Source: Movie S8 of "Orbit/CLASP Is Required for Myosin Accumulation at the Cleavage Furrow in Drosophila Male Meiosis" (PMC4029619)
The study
The authors film living Drosophila primary spermatocytes with fluorescently tagged proteins and test, with drugs, mutants and RNAi, how microtubules, contractile ring components and the microtubule-associated protein Orbit (the fly CLASP) depend on one another during division.

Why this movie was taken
It is one of the tests of whether contractile ring components affect where Orbit goes. The spermatocyte expresses double-stranded RNA against zip, the gene for myosin II heavy chain (MHC), to deplete it, and is filmed in meiosis I. One greyscale channel: GFP-Orbit; brighter means more Orbit. Microtubules and myosin are not shown. Testis cells from adult flies were spread under mineral oil and filmed on a fluorescence microscope with a CCD camera. The methods give one image every 30 s, but no clock or scale bar is visible in the frames seen, and frames may be repeated in the file. The first and last frames look different; whether the view shifts is unsure.

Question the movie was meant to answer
Where is Orbit during meiosis I in a myosin heavy chain-depleted spermatocyte, and does its distribution change over time?

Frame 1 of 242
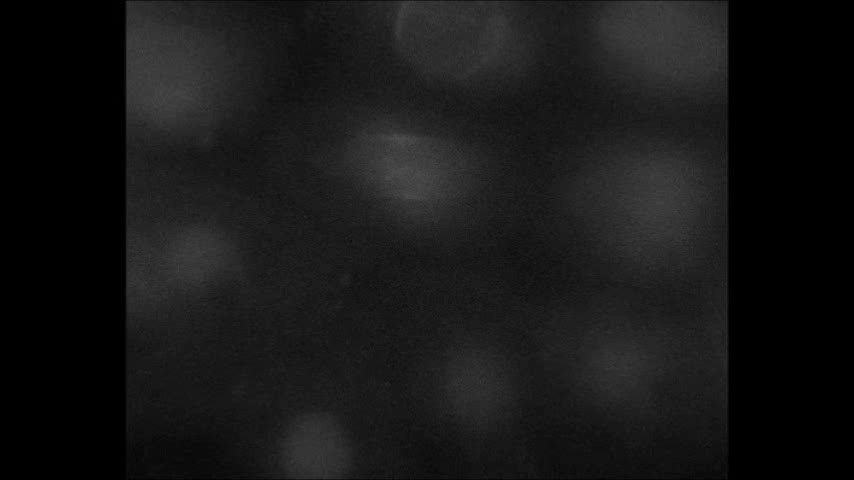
Drosophila primary spermatocytes are large cells that enter meiosis I with two well-separated centrosomes, build a big spindle and then cleave. Orbit, the fly CLASP, binds microtubules near their plus ends and at kinetochores, where in other cells it promotes polymerisation and stabilises the lattice. From anaphase, peripheral microtubules reach the cortex and interior bundles form the central spindle; together they position an actomyosin ring, which in turn is thought to help keep those bundles together. Myosin II heavy chain drives the ring's contraction, so depleting it asks whether Orbit needs a working ring to reach, or stay on, the microtubules at the equator.

At this point GFP-Orbit is only modestly concentrated anywhere. In the cell near the centre it fills a hazy, elongated zone edged by two faint streaks, probably microtubule bundles flanking a spindle, although a membrane edge could look similar, and I can't assign a stage. A neighbour at the top edge carries Orbit along a thin curved rim, perhaps around its nucleus or spindle envelope. The remaining cells give only diffuse signal because they lie out of focus. No furrow or equatorial Orbit band can be identified, and the extent of myosin loss can't be judged here.

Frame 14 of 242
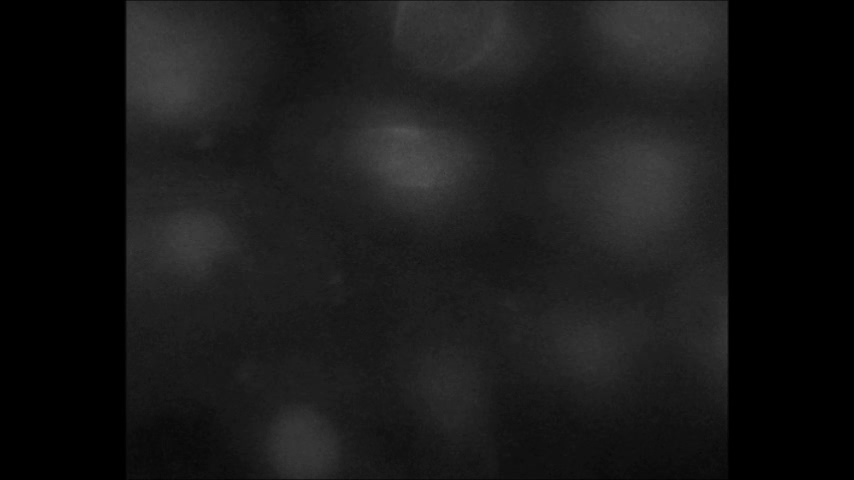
Orbit has not visibly redistributed. In the central cell it still fills an elongated zone bounded by two streaks, with no band across the middle and no ingression to mark a furrow. Both streaks are present in the two separate images this interval contains, 30 s apart by the methods, which fits Orbit on bundled microtubules along the sides of a spindle better than transient aggregates, although a membrane or envelope edge remains possible.

The streaks lie slightly closer together, and the haze between them is slightly stronger, from frame 10. Each image is held for eight or nine frames, so the abruptness says nothing about how fast this happened. Neighbouring cells shift and change in sharpness at the same moment, however, so a change of view or focal plane explains it at least as well as a spindle narrowing, and I would not call it Orbit recruitment. The top neighbour keeps its thin Orbit-bearing rim. So far the movie cannot say whether myosin loss affects Orbit, because no equatorial Orbit population is evident yet.

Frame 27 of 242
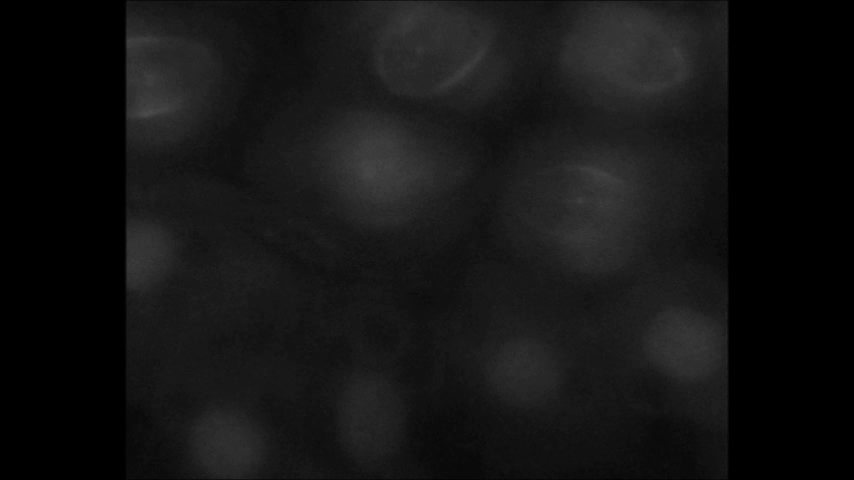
Several spermatocytes now show the same Orbit arrangement: bright arcs curve along the sides of a rounded or lens-shaped zone, with fainter signal inside. The cells at the left edge, at the top and right of centre all show it, which supports the earlier guess that their haze was defocus. The arcs probably mark microtubules bundled along the spindle envelope, which persists around the meiotic spindle in fly males. Small Orbit spots inside some zones could be kinetochores or a centrosome seen from above; one channel can't separate these.

The pattern appears between frames 16 and 21 in many cells at once, while the central cell loses its streaks to blur, so a focal change explains it better than Orbit recruitment or loss. Afterwards the cells drift together and the arcs largely persist, though the upper right one dims. Sister spermatocytes in a cyst divide nearly in step, so the similarity may reflect a shared stage, probably before anaphase. I see no equatorial Orbit band or furrow, leaving the myosin question untested.

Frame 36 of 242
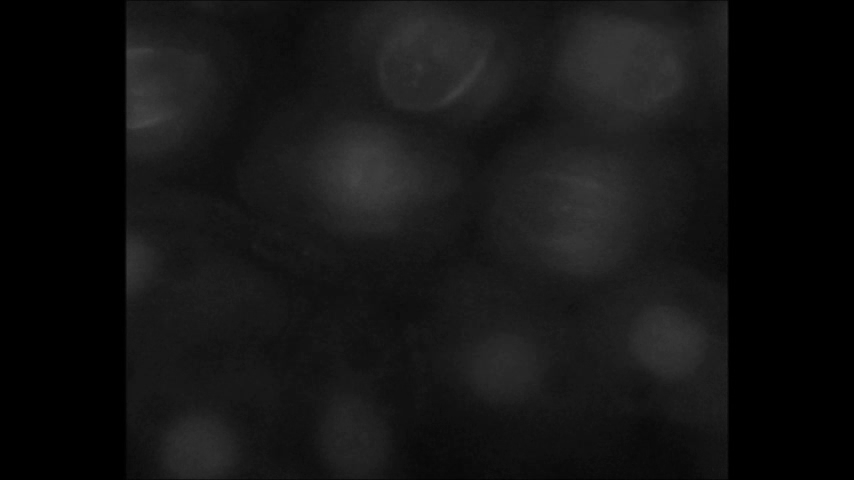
Orbit keeps the same pre-equatorial pattern, with no band across any cell and no furrow. The cells at the top and left edge retain their bright lateral arcs from one image to the next, 30 s apart by the methods, as expected if Orbit sits on persistent structures along the spindle envelope, though one interval is a short test of stability.

In the cell right of centre, the single sharp arc has given way to several fainter, roughly parallel streaks running along the zone, with a small Orbit spot among them. These look more like spindle fibres than an envelope edge, which modestly supports the microtubule reading in this cell. Inside the top cell, two or three spots are now distinguishable, perhaps kinetochores, although centrosomal or other Orbit foci remain possible.

These differences come with the one new image, at frame 36, in which the cells also shift together and the upper right arc fades further. A changed focal plane could therefore expose different bundles and spots without Orbit moving. The effect of myosin depletion remains untested.

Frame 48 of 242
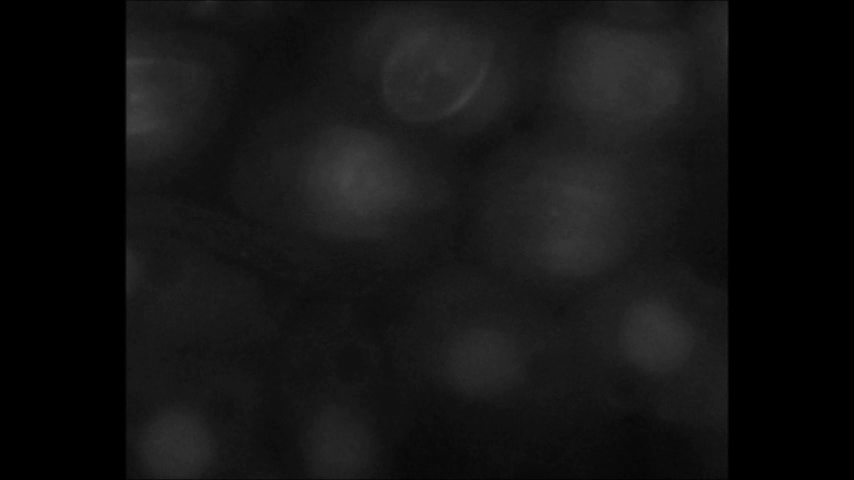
Orbit remains in a pre-equatorial arrangement: no cell shows a band across its middle or a furrow. In the top cell it outlines a nearly closed, rounded zone with a stronger crescent on one side. That closed outline fits Orbit along a nuclear or spindle envelope better than two isolated bundles; in a companion movie of this study, GFP-Orbit rims intact spermatocyte nuclei and outlines the lens-shaped zone of a cell entering division. The crescent may be where bundled microtubules lie against the envelope or run through the focal plane. The left-edge cell keeps its paired lateral streaks, although the lower one is softer.

In the cell right of centre, the parallel Orbit streaks blur while a small spot remains, and the top cell's interior spots also weaken. Fine detail softens in more than one cell at once, as the cells shift together at frame 44, so defocus explains it better than spindle disassembly or Orbit release. Whether Orbit needs myosin remains untested.

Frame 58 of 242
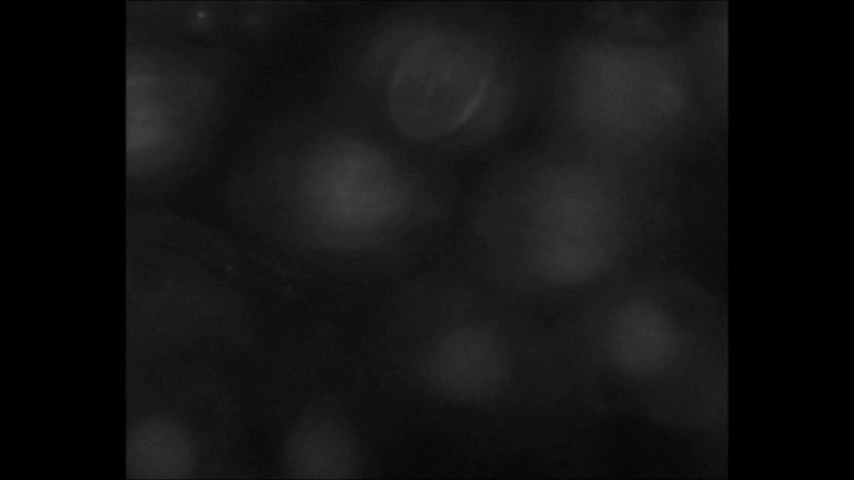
Orbit in the top cell is now uneven around its zone. A shorter, straighter crescent lies on one side and a fainter arc on the other, while the end toward the central cell keeps only a soft edge. The outline is still traceable, so Orbit along the nuclear or spindle envelope remains a good reading, with the crescent marking microtubules bundled against it. In fly male meiosis the nuclear envelope persists as a spindle envelope, and most metaphase microtubules lie outside it (PMC8870657). Inside, a short Orbit streak and a few faint spots are clearer again. They could be kinetochores on the large bivalents, or short spindle fibres.

The left-edge cell's streaks soften and the cell right of centre loses its spot in the same image, from frame 53, as the cells drift. Loss of detail in some cells and gain in another fits a shift or tilt of focus, which may explain part or all of this. No cell shows an equatorial band or furrow, so Orbit's dependence on myosin remains untested.

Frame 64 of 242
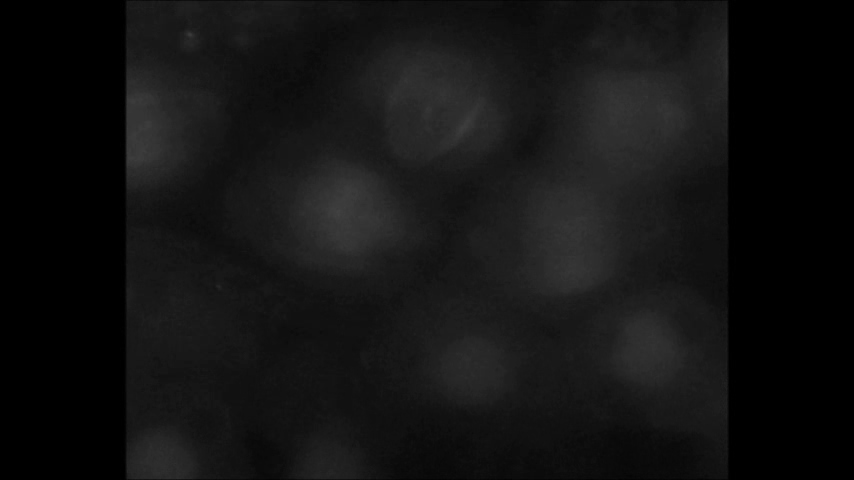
In the top cell, the strongest Orbit population has become a straighter, shorter streak lying slightly nearer the middle of the zone, with a faint tail running toward the end of the zone nearest the central cell. A stiff microtubule bundle against or near the spindle envelope would look like this. The bundle may be drawing inward as the spindle organises, but the opposite arc fades to a soft edge at the same time, so a different focal slice through a curved surface is at least as likely. A small Orbit focus remains inside, still compatible with a kinetochore or a short spindle fibre.

The interval adds a single new image, at frame 61, in which all the cells have drifted together, so it cannot show how quickly the streak changed. Elsewhere Orbit is mostly defocused haze. No equatorial band or furrow is visible, so the top cell still looks pre-equatorial and Orbit's need for myosin is untested.

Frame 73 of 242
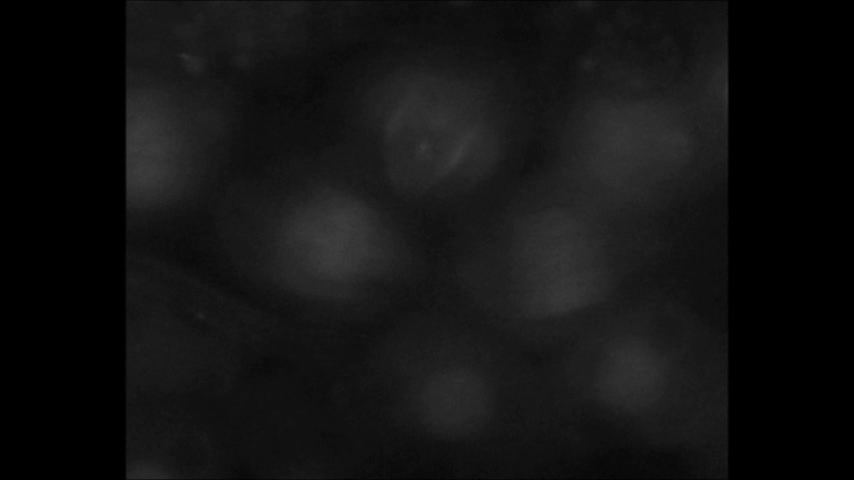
Orbit in the top cell again lies along two roughly parallel streaks on opposite sides of the zone, one strong and one faint, with a compact focus between them. The fainter streak had only been a soft edge, so its return argues against its loss having been bundle disassembly. Two flanking Orbit tracks fit microtubule bundles along the sides of a spindle seen in section. The sharper focus could be a kinetochore on a bivalent, since CLASPs bind kinetochores in other cells, but a centrosome viewed from above or a fibre seen end-on would look similar.

These details come back together in the next image, at frame 70, as the cells move. A structure that fades and returns within about a minute is more simply refocused than lost and rebuilt. With no equatorial band or furrow, Orbit's need for myosin remains untested.

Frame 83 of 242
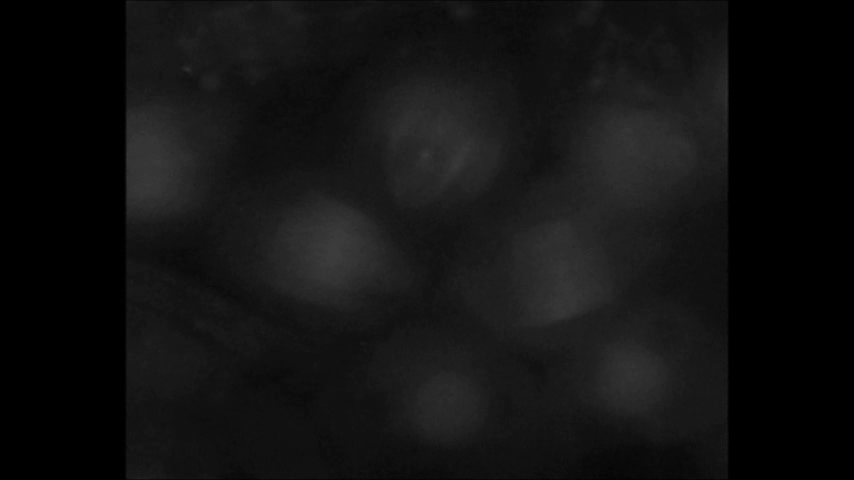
Orbit in the top cell stays on the same structures: one strong lateral bundle and a compact focus beside it. The focus keeps its place in the zone while the whole cell drifts with its neighbours, so it is probably anchored to something lasting, such as a kinetochore or centrosome, rather than being a passing aggregate. The bundle now looks broader and softer, perhaps two closely spaced strands, and lies slightly nearer the focus, while the faint opposite streak fades again. Spindle microtubules could be gathering inward around the chromosomes, but that streak has already vanished and returned once, so a different optical section remains the simpler explanation.

The cell right of centre shows Orbit signal ending at a somewhat crisper edge on one side, probably a lateral bundle or envelope margin. No equatorial band or furrow is visible, so myosin's influence is still untested.

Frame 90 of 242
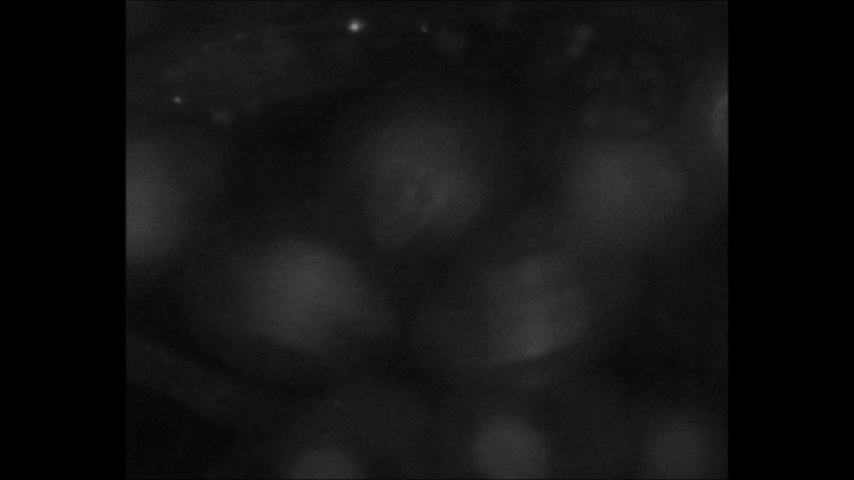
Orbit in the cell right of centre now lies along roughly parallel tracks: a crisp streak along one side of the zone and a separate fainter band toward the opposite side, both brighter near their middles. A faint Orbit spot also appears in the cytoplasm just outside the crisp streak, level with those bright middles. Parallel streaks were seen here around frame 36, so lateral bundles may simply be back in focus. The midway brightening and the outer spot are new, however, and would be expected if interior bundles and a peripheral bundle were both beginning to load Orbit at an equator. Dimmer cytoplasm is discernible on both sides of the zone, so most Orbit is still in the spindle region.

In the top cell the strong bundle has faded, and the compact focus has given way to faint mottling. Opposite changes in neighbours fit a shifted or tilted focal plane better than Orbit release in one and recruitment in the other. The signs of an equator are faint and no furrow is visible, so Orbit's need for myosin remains open.

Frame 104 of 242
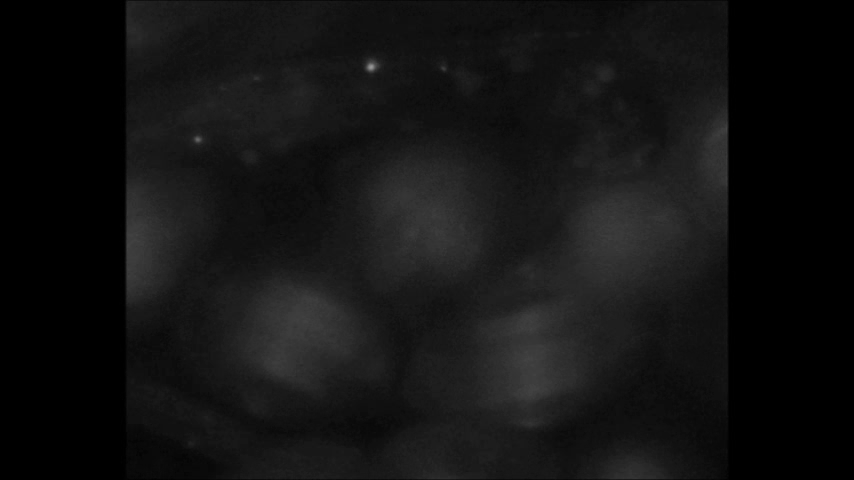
Orbit in the cell right of centre is now arranged as in anaphase. Several distinct, parallel interior tracks are brightest at their middles, which line up across the cell. Two small Orbit foci flank them in the same line, one just beyond each outer track, near opposite cell margins. In a companion movie of a Pebble-depleted spermatocyte, GFP-Orbit forms the same layout after anaphase, bright middles on interior bundles with a focus at the cortex. In fly spermatocytes peripheral microtubules contact the cortex in anaphase while a separate interior set stays within the envelope (PMC8870657), so the paired foci are probably the midpoints of peripheral bundles, or a ring of Orbit at the equatorial cortex cut in section.

The foci lie about 1.7 times as far apart as the width spanned by the interior tracks, and no furrow is visible, so Orbit has probably gathered at the equator before constriction.

The central cell also shows clearer parallel bands and, by frame 104, a small focus outside its lower one. The top cell keeps faint Orbit foci in haze without a band, and a curved rim in the right-edge cell sharpens and then softens.

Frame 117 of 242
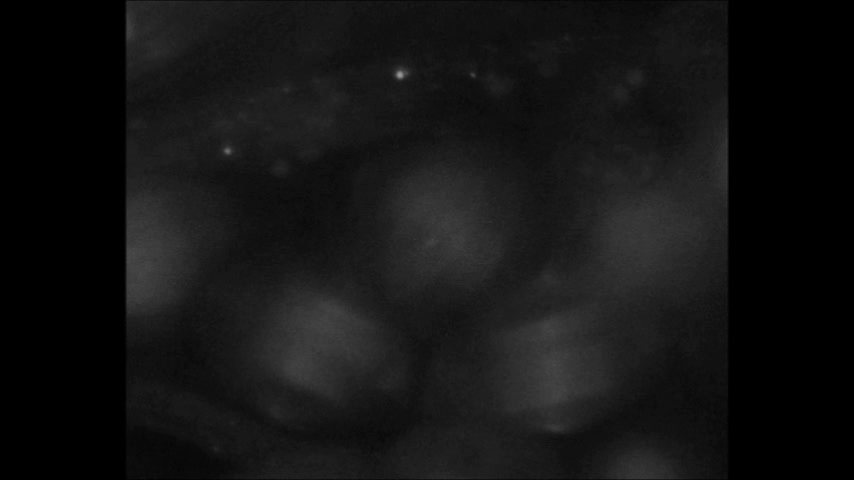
Orbit in the cell right of centre holds its equatorial pattern: the bright middles of the interior tracks form a continuous band across them, with the two foci still in line near opposite cell margins. Bundles bowing through focus would not be expected to give both a straight band and paired outer foci, so Orbit on overlapping central spindle microtubules and at the equatorial periphery is now the better reading. The foci are only about 5% closer than at frame 96, too little to call constriction.

The central cell has the same layout seen obliquely. Its parallel bands are brightest midway, and a clear Orbit focus lies outside the lower band in line with those middles. Two neighbours reaching this arrangement together is what a synchronous cyst in anaphase would show. The top cell keeps a short streak or pair of foci, perhaps kinetochores or fibre fragments, without a band, so it may be behind.

Orbit therefore probably reaches the midzone and equatorial periphery in cells expressing zip RNAi, although residual myosin is unknown and the poles and chromosomes are not marked.

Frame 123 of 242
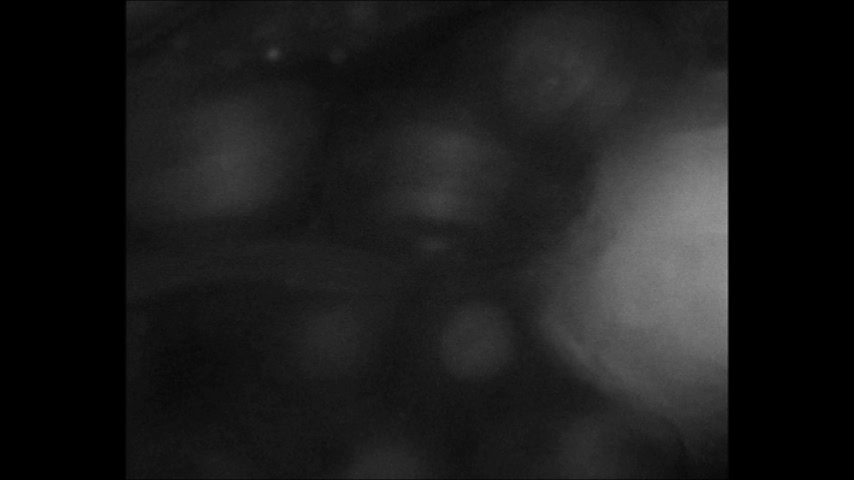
The spread cells have been carried sideways, and the spindle-bearing cell now near the middle is the former central cell. Its bands keep their mutual tilt after a modest rotation, its Orbit focus still lies outside the lower band beyond a dark gap, and the former top cell, with two Orbit spots, still lies above and to the right of it. The former cell right of centre is no longer visible, probably beneath or beyond the bright mass. The hazy cell on the left is probably the former left-edge cell.

Orbit in the spindle-bearing cell stays on parallel tracks with aligned bright middles and on the outer focus. Surviving this change of position favours real enrichment midway along interior and peripheral bundles, as in anaphase. The former top cell shows spots but no midline band, so it still looks earlier. I see no furrow.

The large, much brighter mass at the right edge has probably been carried in as the preparation moved under oil. Its smooth, intense signal suggests thicker or autofluorescent tissue rather than Orbit recruitment in a spermatocyte. The smooth disc beside it is probably a nucleus or small cell.

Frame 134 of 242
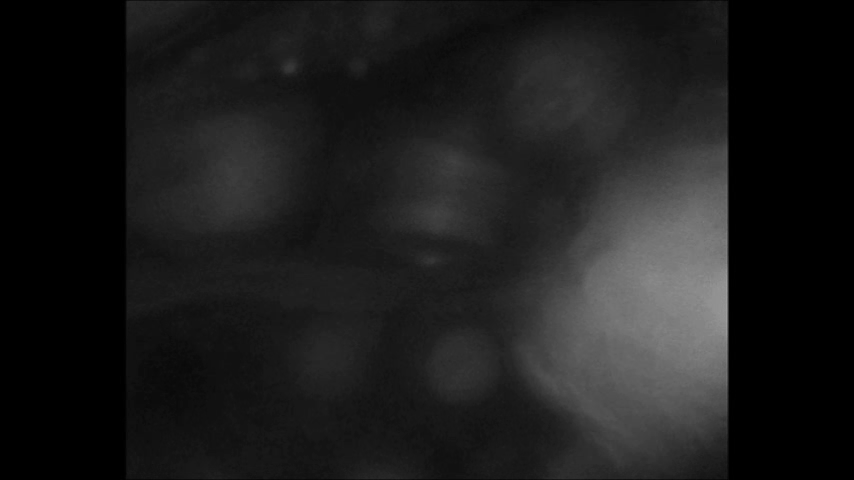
Orbit in the spindle-bearing cell near the centre keeps its arrangement: parallel tracks brightest midway, with the short streak beyond a dark gap. That streak is now crisper and looks like the bright middle of a faint, outward-bowed line, as expected for a peripheral microtubule bundle carrying Orbit at its midpoint. This modestly supports equatorial enrichment over an isolated aggregate, though a bundle bowing through focus would look the same. The track on the opposite side now slopes relative to the others, perhaps because the spindle has tilted or been deformed.

The outermost tracks stay almost equally far apart, so there is no sign of the equator narrowing. That could reflect lost myosin or simply a stage before furrowing.

The changes are present by frame 130, with little afterwards. The bright mass and the cells on the far side have moved slightly toward each other, so the spread tissue is probably flowing or being squeezed, which could account for the tilt and sharper focus without Orbit redistributing.

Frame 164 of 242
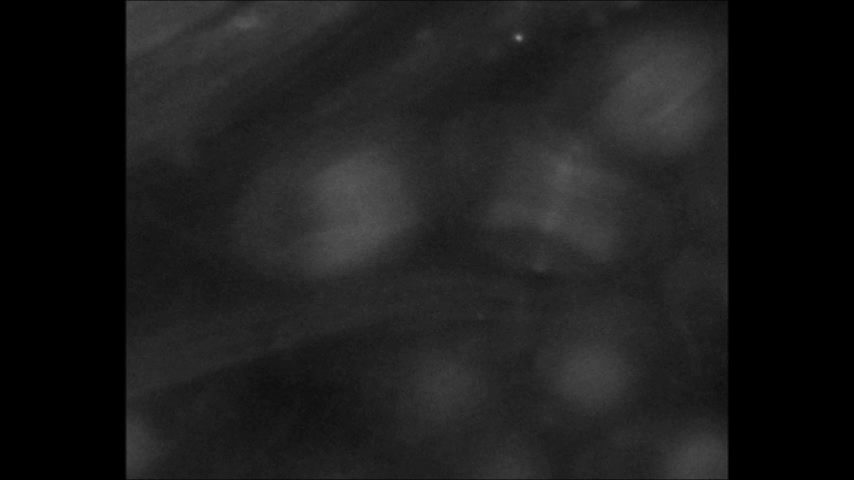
Orbit in the spindle-bearing cell, now right of centre, is concentrating at the middle of its interior microtubule bundles. From frame 147 the broad bright stretches tighten into compact patches on each track, joined by a thin line across them. This is what Orbit on the overlap zone of an anaphase central spindle would look like. The streak outside the lower track shortens to a focus in line with the patches, and a fainter focus lies in the same line beyond the upper track, so Orbit also marks the equatorial periphery on both sides.

The two outer foci stay almost equally far apart, so the equator is not visibly narrowing. The interior bundles begin to behave differently: the lower track bows inward, and the gap between it and the lower focus widens by about 40%. If the zip RNAi worked, Orbit can gather at both places without a contracting ring, but a stage before furrowing remains possible.

The upper right neighbour, probably the former top cell, shows oblique lateral streaks without a band, as expected if it is lagging. The bright mass has left, consistent with drifting material.

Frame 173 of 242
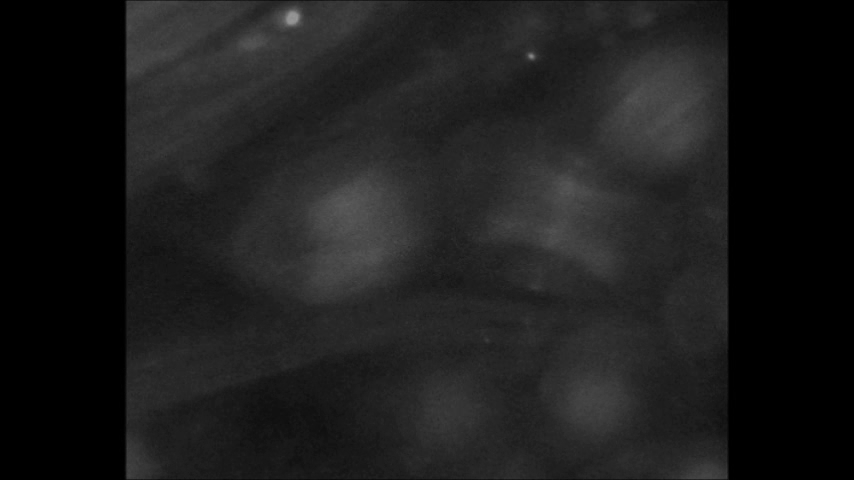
Orbit stays concentrated midway along the bundles in the spindle-bearing cell, with no sign that it is being lost from the presumed central spindle. The bright patches still line up across the tracks, although the line joining them is softer. The lower track now arches more clearly, its middle lying closer to the spindle interior than its ends. Central spindle bundles drawn together at the overlap would look like this, but tilt or pressure on the tissue could bend them too. The outer focus is fainter but as far from the upper track as before, so this inward bowing is not matched by a narrowing equator.

In the left cell, Orbit resolves into a compact patch and a separate lower band, probably neighbouring bundles, without a clear equatorial line.

Only one new image, at frame 173, falls in this interval, so I cannot tell refocusing from movement by its abruptness. The arching continues the direction seen over the preceding images, which slightly favours real bending. Orbit's persistence is compatible with myosin-independent retention, but the depletion and stage remain unverified.

